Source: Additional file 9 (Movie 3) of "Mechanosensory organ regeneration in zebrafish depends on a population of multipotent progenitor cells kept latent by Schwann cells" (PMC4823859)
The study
The authors destroy neuromasts (small sensory organs of the posterior lateral line) in living zebrafish with electrical pulses from a microelectrode, and follow the remaining lateral line cells. Neuromasts are normally linked by a thin line of interneuromastic cells (INCs) along the trunk and tail.

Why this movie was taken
It follows a more severe injury than loss of one neuromast. In a 3-day-old tg(et20:GFP) larva, neuromasts L3 to L8 were electroablated and the INCs posterior to L3 were scraped away by sliding the microelectrode through the skin, leaving lateral line cells on only one side of the damage. Green is GFP, which labels INCs and the mantle cells that form a ring in each neuromast. Single panel, anaesthetised larva, confocal time-lapse (the methods describe maximum projections). One image every 30 min, from 4 to 34.5 h post injury; the printed clock is hours:minutes. Head side appears to be left (inferred). No scale given.

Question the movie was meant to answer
What, if anything, do the remaining GFP-labelled cells do after this injury, where and when?

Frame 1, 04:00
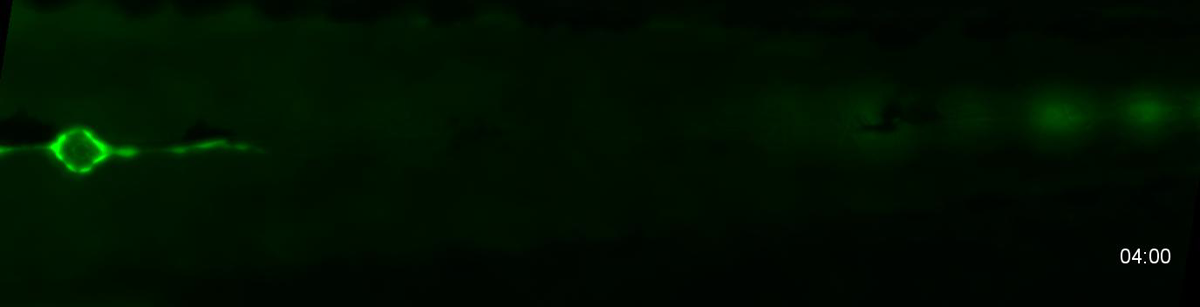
The posterior lateral line senses water movement through neuromasts, each with central mechanosensory hair cells, surrounding support cells and an outer ring of mantle cells. Interneuromastic cells (INCs), left behind by the migrating primordium during development, link the neuromasts in a thin chain. Other work shows that INCs are normally quiet, held in check by signals from the lateral line nerve and its glia, yet can proliferate and build new neuromasts when released from that restraint. Here both the organs and their connecting chain have been removed, so recovery of the tailward territory would need cells supplied from the head side alone.

At 4 h post injury, one neuromast survives, probably L2, with its GFP-labelled mantle cells forming a closed ring around an almost unlabelled centre where hair and support cells should sit. INCs remain attached at both poles. On the tail side they form an elongated, uneven strand that stops a short way out, marking the living edge of the system. Beyond it no labelled chain is visible along the flank. The diffuse patches near the tail lack ring or strand structure and could be autofluorescence, damaged tissue or out-of-focus signal. One frame cannot show whether the strand's end is already moving.

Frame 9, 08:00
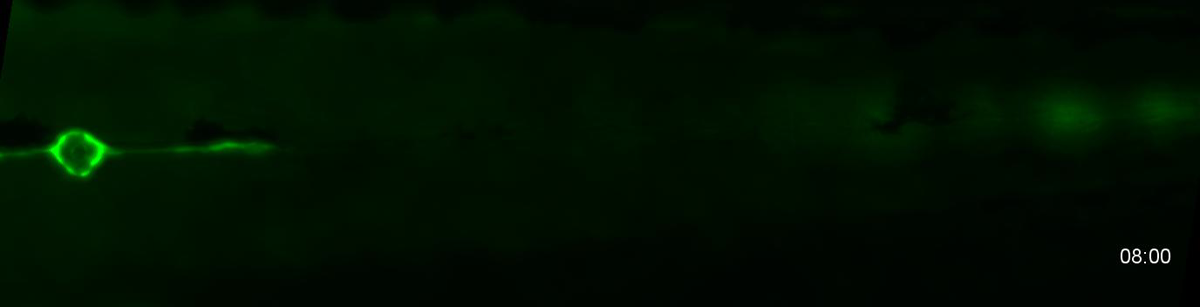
The surviving INCs are moving tailward and gathering near the cut end of their chain, so the remnant is already active. The thickened cell body that sat against the neuromast's tail-side pole at 4 h elongates, leaves the pole and slides along the strand by about one neuromast diameter, nearly joining the cells ahead. It leaves only a faint thread behind. The tip advances much less, perhaps a quarter of that distance, so the rear cells are catching up and the front is becoming a thicker, more continuous group. The neuromast holds its position, which argues against tissue drift.

Loss of neighbours on the tail side may have freed these cells to migrate, while the front cells are probably slowed by damaged tissue or still organising. Redistribution of existing cells is enough to explain the thickening; no division is resolved. The mantle ring stays closed, with no clear sign of cells leaving it, and the damaged territory remains empty of labelled chain.

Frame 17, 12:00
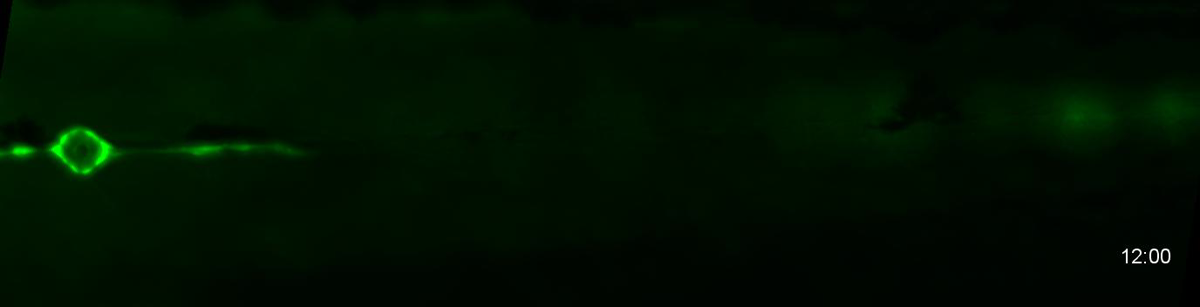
At the cut end, the INCs push a tapered tip about half a neuromast diameter into the damaged territory by 10:30, then stop and lose a little of it. The bright body just behind the tip leads this push until 10:00, but from then to 12:00 the strongest signal shifts back headward by about one diameter and meets the lagging body, which has stayed still since 8 h. The thick front group is thereby drawn out into a longer, uneven chain, so the gathering at 8 h was temporary. Probably a cell behind the leader stretches or slides backward while its front end keeps contact; signal adding up where two cells overlap could explain part of the shift. INCs therefore move both ways along the chain rather than only toward the damage.

Head-side of the surviving neuromast, an INC also moves tailward. Its thickened body enters view at about 09:30, advances slowly, then by 12:00 is compact, bright and roughly half a neuromast diameter from the head-side pole. It could be a migrating cell body drawn together, or a cell rounding before division; no division is seen yet. Nothing here shows that the injury caused this movement. The mantle ring persists, giving no sign that it supplies cells.

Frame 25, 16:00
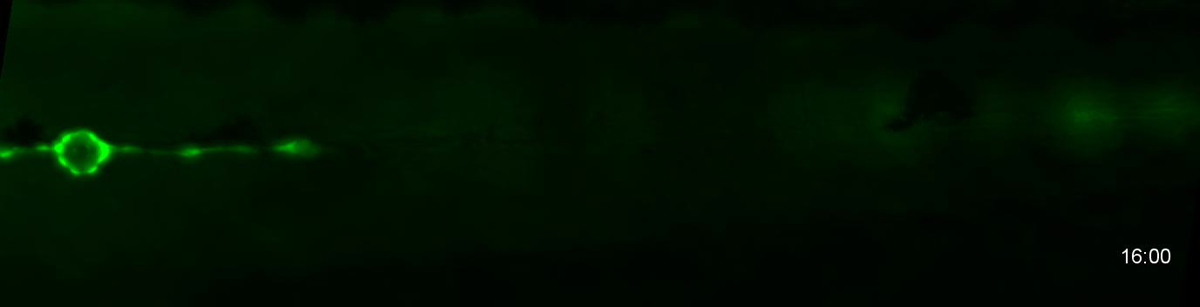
The leading INCs regroup, changing from a stretched file into a compact group while the tip gains only about 0.3 of a neuromast diameter. By 14:00 the front body has pulled slightly ahead, joined by at most faint signal. A follower then extends forward and meets it by 15:30, and at 16:00 a bright wedge overlaps a broader, dimmer front body, most likely two cells packed together. The bright body farther back slips headward by up to 0.4 of a diameter until 14:00, then regains part of it, so the followers are not advancing as one.

Head-side of the neuromast, the compact INC of 12:00 elongates at 12:30-13:00 and by 13:30 is replaced by two separate bodies. One stays at the headward edge of view; the smaller moves tailward and reaches the neuromast's pole by 15:30, then sits just outside it. Rounding, elongation and separation in this order would fit a division, but two overlapping cells pulling apart would look similar, and no nucleus is labelled.

A faint body also emerges beside the tail-side pole from 12:30 and remains there. It could be an INC that had been pressed against the organ or a mantle cell; the outline does not separate these. A small ventral gap opens between mantle cells, but the ring persists.

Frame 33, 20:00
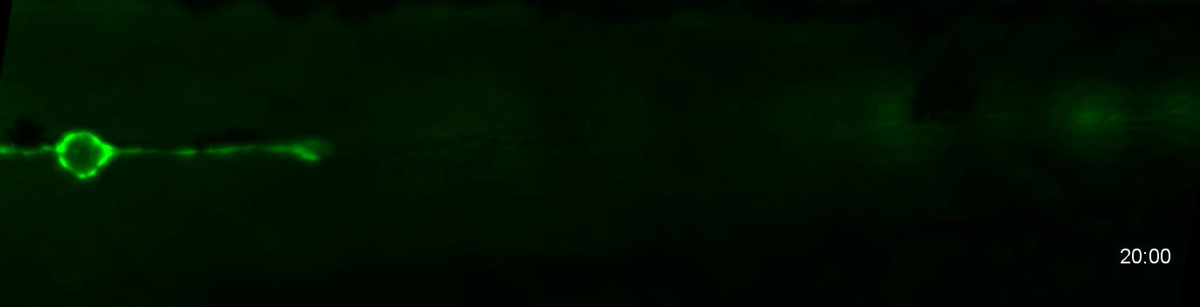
The leading INCs are rearranging within the front group more than they are gaining ground: the tip reaches forward at 17:00, draws back, and ends only about a fifth of a neuromast diameter ahead. The bright wedge that overlapped the broader, dimmer front body at 16:00 extends along its ventral flank from about 18:30-19:00. By 20:00 the two form a fork, supporting the reading of two separate cells, with the dimmer one still slightly in front. A follower can therefore probably slide up beside a leader rather than simply queue behind it.

Behind them, the rearmost body lengthens and resolves into two by 19:30. One stays near its old position while the other stretches tailward, and the gap behind the front group largely closes. This could be two overlapping cells separating or a division; no mitotic rounding is visible. The faint body beside the tail-side pole stays put.

Head-side of the neuromast, the small body that had come up to the pole merges with the ring's signal around 17:30-18:30 and is visible just outside it again by 19:30. It touches the ring repeatedly, and this gives no clear evidence that it joins the mantle. The ring persists, and no labelled chain crosses the damaged territory.

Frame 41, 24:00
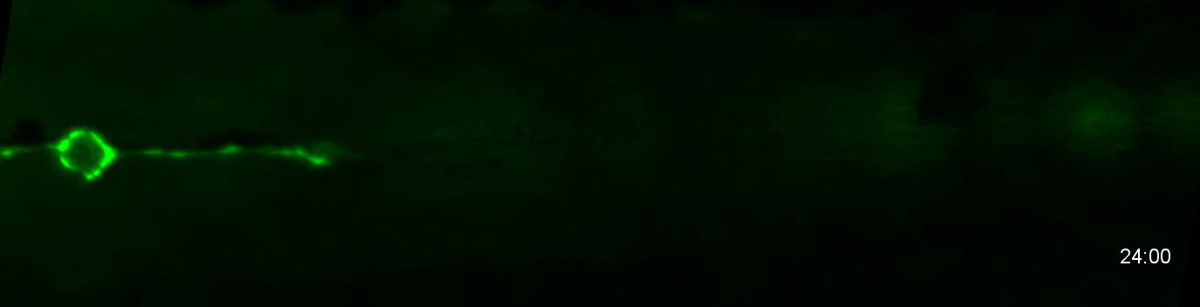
The INCs keep exploring and changing shape, but the cut end gains little. The bright wedge cell lengthens tailward early, ending only about a sixth of a neuromast diameter ahead, and by 24:00 its signal is concentrated at its front, as if the body has drawn up there. Beside and slightly ahead of it, the dimmer leader extends a faint, thin process into the damaged territory around 21:30 and again at 24:00, probably testing the substrate without pulling its body along.

The closing of the gap noted at 20:00 was brief: the follower separates by 20:30, then compacts and edges forward after 22:00 while the body behind it slips back. From about 21:00 the faint body that had sat beside the neuromast's tail-side pole sets off tailward, moving about 0.4 of a diameter by 24:00 and closing on the body that is slipping back toward it. The chain thus gains a moving member at its rear. Whether this cell was an INC resting against the organ or came from the mantle is not resolved.

Head-side contact thins again after 20:30, so it was not lasting. The mantle ring bulges at its ventral edge beside a small gap, perhaps as one cell changes shape; the rest of the ring keeps its outline.

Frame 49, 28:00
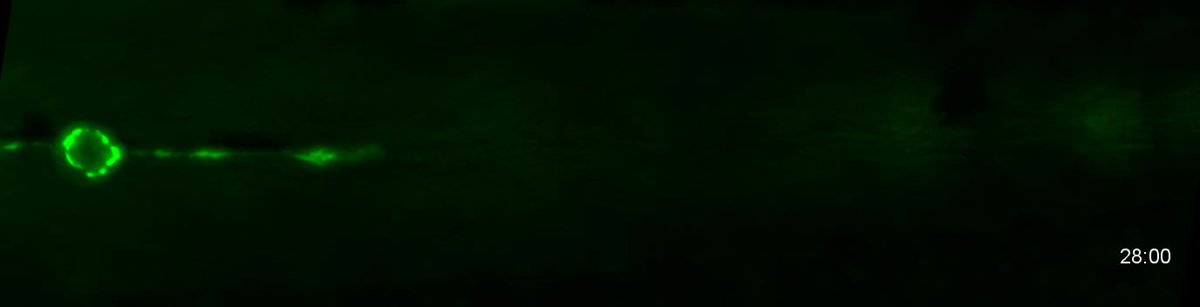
The front has started moving again, still led by the dimmer INC. Its thin process carries a small separate swelling at its far end between 25:00 and 26:30, and by 28:00 the cell's broader signal has extended into that region, leaving the tip about 0.6 of a neuromast diameter farther from the organ; tissue stretching contributes part of this. The probing seen at 24:00 therefore probably did come before advance. The brighter wedge cell first draws back from the ventral flank by about 0.3 of a diameter, closing the fork, and is compact and rounded at 26:00-27:30 before moving forward again behind the leader. A smaller bright body lies just behind it by 27:00. Rounding could precede division, but a second bright segment was already there at 24:00, so two overlapping cells explain this as well.

The followers do not keep up. The one behind the front slips headward while cells nearer the neuromast move tailward, so they crowd together and a gap opens ahead of them. The rearmost of these, the body that had left the tail-side pole, joins the crowd by 27:00 and then separates and slips back toward the organ at 28:00. Traction probably passes unevenly along the chain.

Head-side contact thins further. Gaps between mantle cells become clearer, but the ring persists.

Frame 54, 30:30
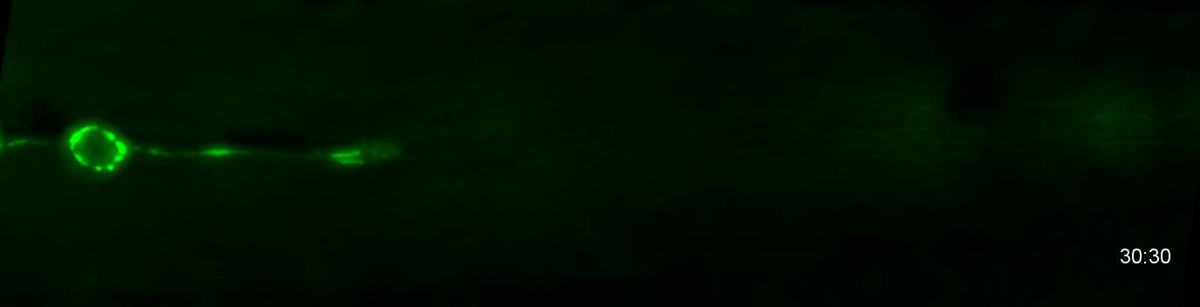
The front INCs are closing ranks: the brighter trailing signal moves up behind the dimmer leader by roughly 0.4 of a neuromast diameter, while the leading tip gains only about a fifth once the tailward drift of the whole larva, neuromast included, is discounted. The bright part stretches forward from 28:30 and at 29:00 resolves into a small rear body and a longer one ahead, then shortens beside the leader by 30:00, as expected if cells grip ahead and pull their rear in. By 30:30 it shows two parallel streaks, so it probably holds two cells lying side by side, though the folded edges of one are not excluded; no division is visible.

The next follower, now a compact body where two had crowded together, barely moves, so the gap noted at 28:00 widens further, from about 1.4 to nearly 2 diameters. A fine labelled thread still spans it, probably a drawn-out process that keeps the chain connected.

The faint body nearest the tail-side pole falls back toward the neuromast by about a quarter of a diameter and stretches, and its signal nearly meets the ring. It therefore wanders both ways along the same path and keeps some contact with the organ. The ring itself persists. Most of the stripped territory remains empty.

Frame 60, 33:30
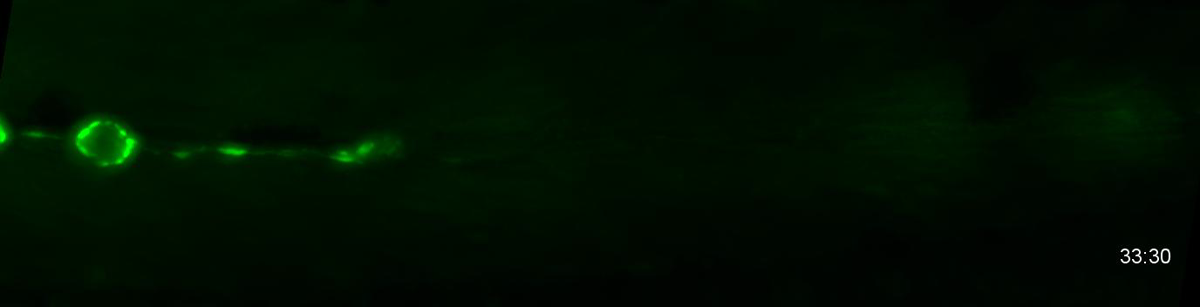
The front stalls and loses a little ground while the rear of the chain moves up. Once the larva's tailward drift is discounted, the leading tip slips back by less than a fifth of a neuromast diameter. From about 31:30 to 32:00 the dimmer leader extends a fine process into the stripped territory, and from 32:30 a faint speck lies about one diameter ahead of it and is still there at 33:30, shifting dorsally and ventrally by a fraction of a diameter. It could be the detached or unlabelled-looking far end of that process, or a cell fragment; the body has not followed it.

The faint body near the tail-side pole moves about 0.4 of a diameter away from the organ again and compacts, and a thin process links it to the follower ahead. This body behaves like a migrating INC, though its origin remains unresolved. The follower itself edges forward by about a fifth. The wide gap ahead of it narrows slightly by 31:30 and then stays nearly as wide, crossed only by a beaded thread, so the chain has not closed up.

Head-side, the INC lengthens tailward around 31:30-32:00 but mostly moves with the drifting larva. The same drift probably brings the brighter labelled signal into view behind it; this could be another INC or a neighbouring neuromast's edge. The mantle ring's ventral edge smooths, then forms a small step by 33:00, probably mantle cells shifting against each other.

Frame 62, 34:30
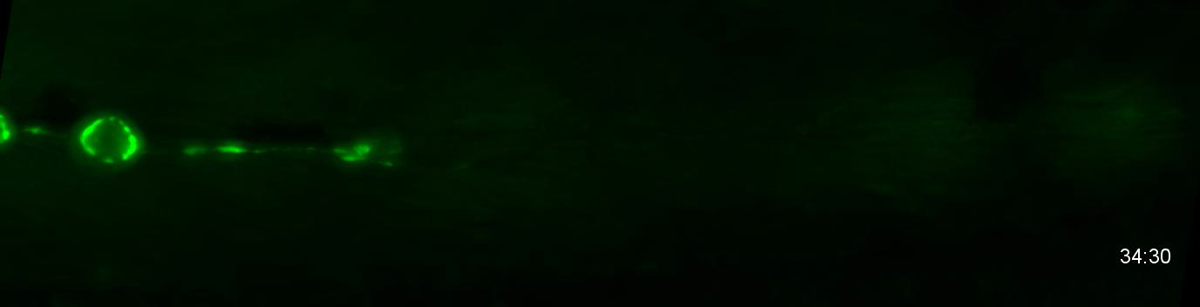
The INCs end the movie still active but have regained little ground. The body near the tail-side pole stretches and moves only about an eighth of a neuromast diameter tailward relative to the organ, nearly meeting the next follower, which slips back slightly. A thin, beaded thread still links them to the front group. There the dim leader gains nothing, while a fine streak appears along its ventral flank by 34:30, probably a process from the brighter cell. A faint speck remains about one diameter ahead of the leader to the end; no labelled body joins it to the front, so it is not evidence of advance.

Head-side, the signal carried into view as the larva drifts tailward now curves like a mantle ring, favouring a neighbouring neuromast over another INC. The surviving ring opens small ventral gaps, and labelled contact at its tail-side pole is faint or absent.

Over 30 h, INCs from one side migrate into the damage by probing, stalling, slipping back and regrouping, yet most of the territory stays empty and no new neuromast forms. Damaged substrate or too few cells may limit them; this movie cannot separate these, or show later recovery.

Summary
Neuromasts sense water movement, and GFP marks their mantle rings and the INC chain between them. With the tail-side organs and chain removed, INCs beside one surviving neuromast supply the only visible extension into the damage. Between 4 and 8 h a rear INC leaves the organ's pole and nears the cells ahead. The cut end advances to 10:30, then cells stretch back, regroup, overlap and fork (10:30-24 h). From 24 to 30:30 a dim leader probes and advances while brighter signal moves in behind it. The front then stalls or slips slightly back, while the followers stay behind a gap of more than one and a half neuromast diameters.

By 34:30 the tip is about two neuromast diameters farther from the organ than at 4 h. Nearby tissue and pigment also shift tailward relative to the organ, so growth or stretching may explain between a tenth and a third of this. The mantle ring persists, but a labelled body emerges beside its tail-side pole at 12:30 and sets off along the chain from 21:00; it may be an INC or a mantle cell. Total labelled signal in the tail-side chain more than doubles while the ring does not brighten, which would fit added cells or stronger GFP. No division is resolved with certainty, and no new neuromast forms.

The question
The movie answers this partly. The surviving INCs do respond: they elongate, rearrange and extend tailward into the stripped territory. Movement is under way by 8 h, and the tip lies progressively farther out at 12:00, 24:00 and 30:30, with no further gain at 34:30. Advance beyond that of the surrounding tissue and changes in cell order argue against passive stretching alone. The invasion is slow and short: most of the territory still lacks a labelled chain at the end. In the same study's movie of a small gap, by contrast, INCs reach in from both sides and bridge it between about 10 and 14 h. The movie does not settle whether INCs proliferate or whether mantle cells contribute, and does not show whether neuromasts form later. In other work on tail-fin amputation, INCs rather than mantle cells were the main source of new neuromasts (PMC9285731). Without an uninjured control, the movie cannot show that injury triggered the movement.

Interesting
1. The dimmer INC stays foremost from 16:00 to the end. A brighter cell draws level along its ventral flank by 20:00, then falls back by 26:00 and settles behind it. Leadership may therefore be stable, perhaps because the front cell alone meets open substrate. I am moderately sure of the order, less sure of cell boundaries. Mosaic membrane and nuclear labels would test it, along with ablating the current leader.

2. The mantle ring loses its pointed tail-side pole late in the movie and becomes a smooth oval, and labelled contact there is faint or absent at 34:30. INCs may normally pull on the organ, with smoothing reflecting lost tension. The shape change is clear, the cause a guess; focus or maturation could contribute. Laser-cutting the chain beside an intact neuromast and measuring recoil would test it.

3. Head-side of the organ, an INC becomes compact and bright at 12:00, elongates, and is two bodies by 13:30; the smaller reaches the neuromast's pole by 15:30. This could be a division, so release from quiescence may reach past the organ. Confidence is low: overlapping cells could separate in the same way, and uninjured INCs may do this too. A nuclear label with uninjured controls and wider-field tracking, with and without nerve or glial damage, would test it.

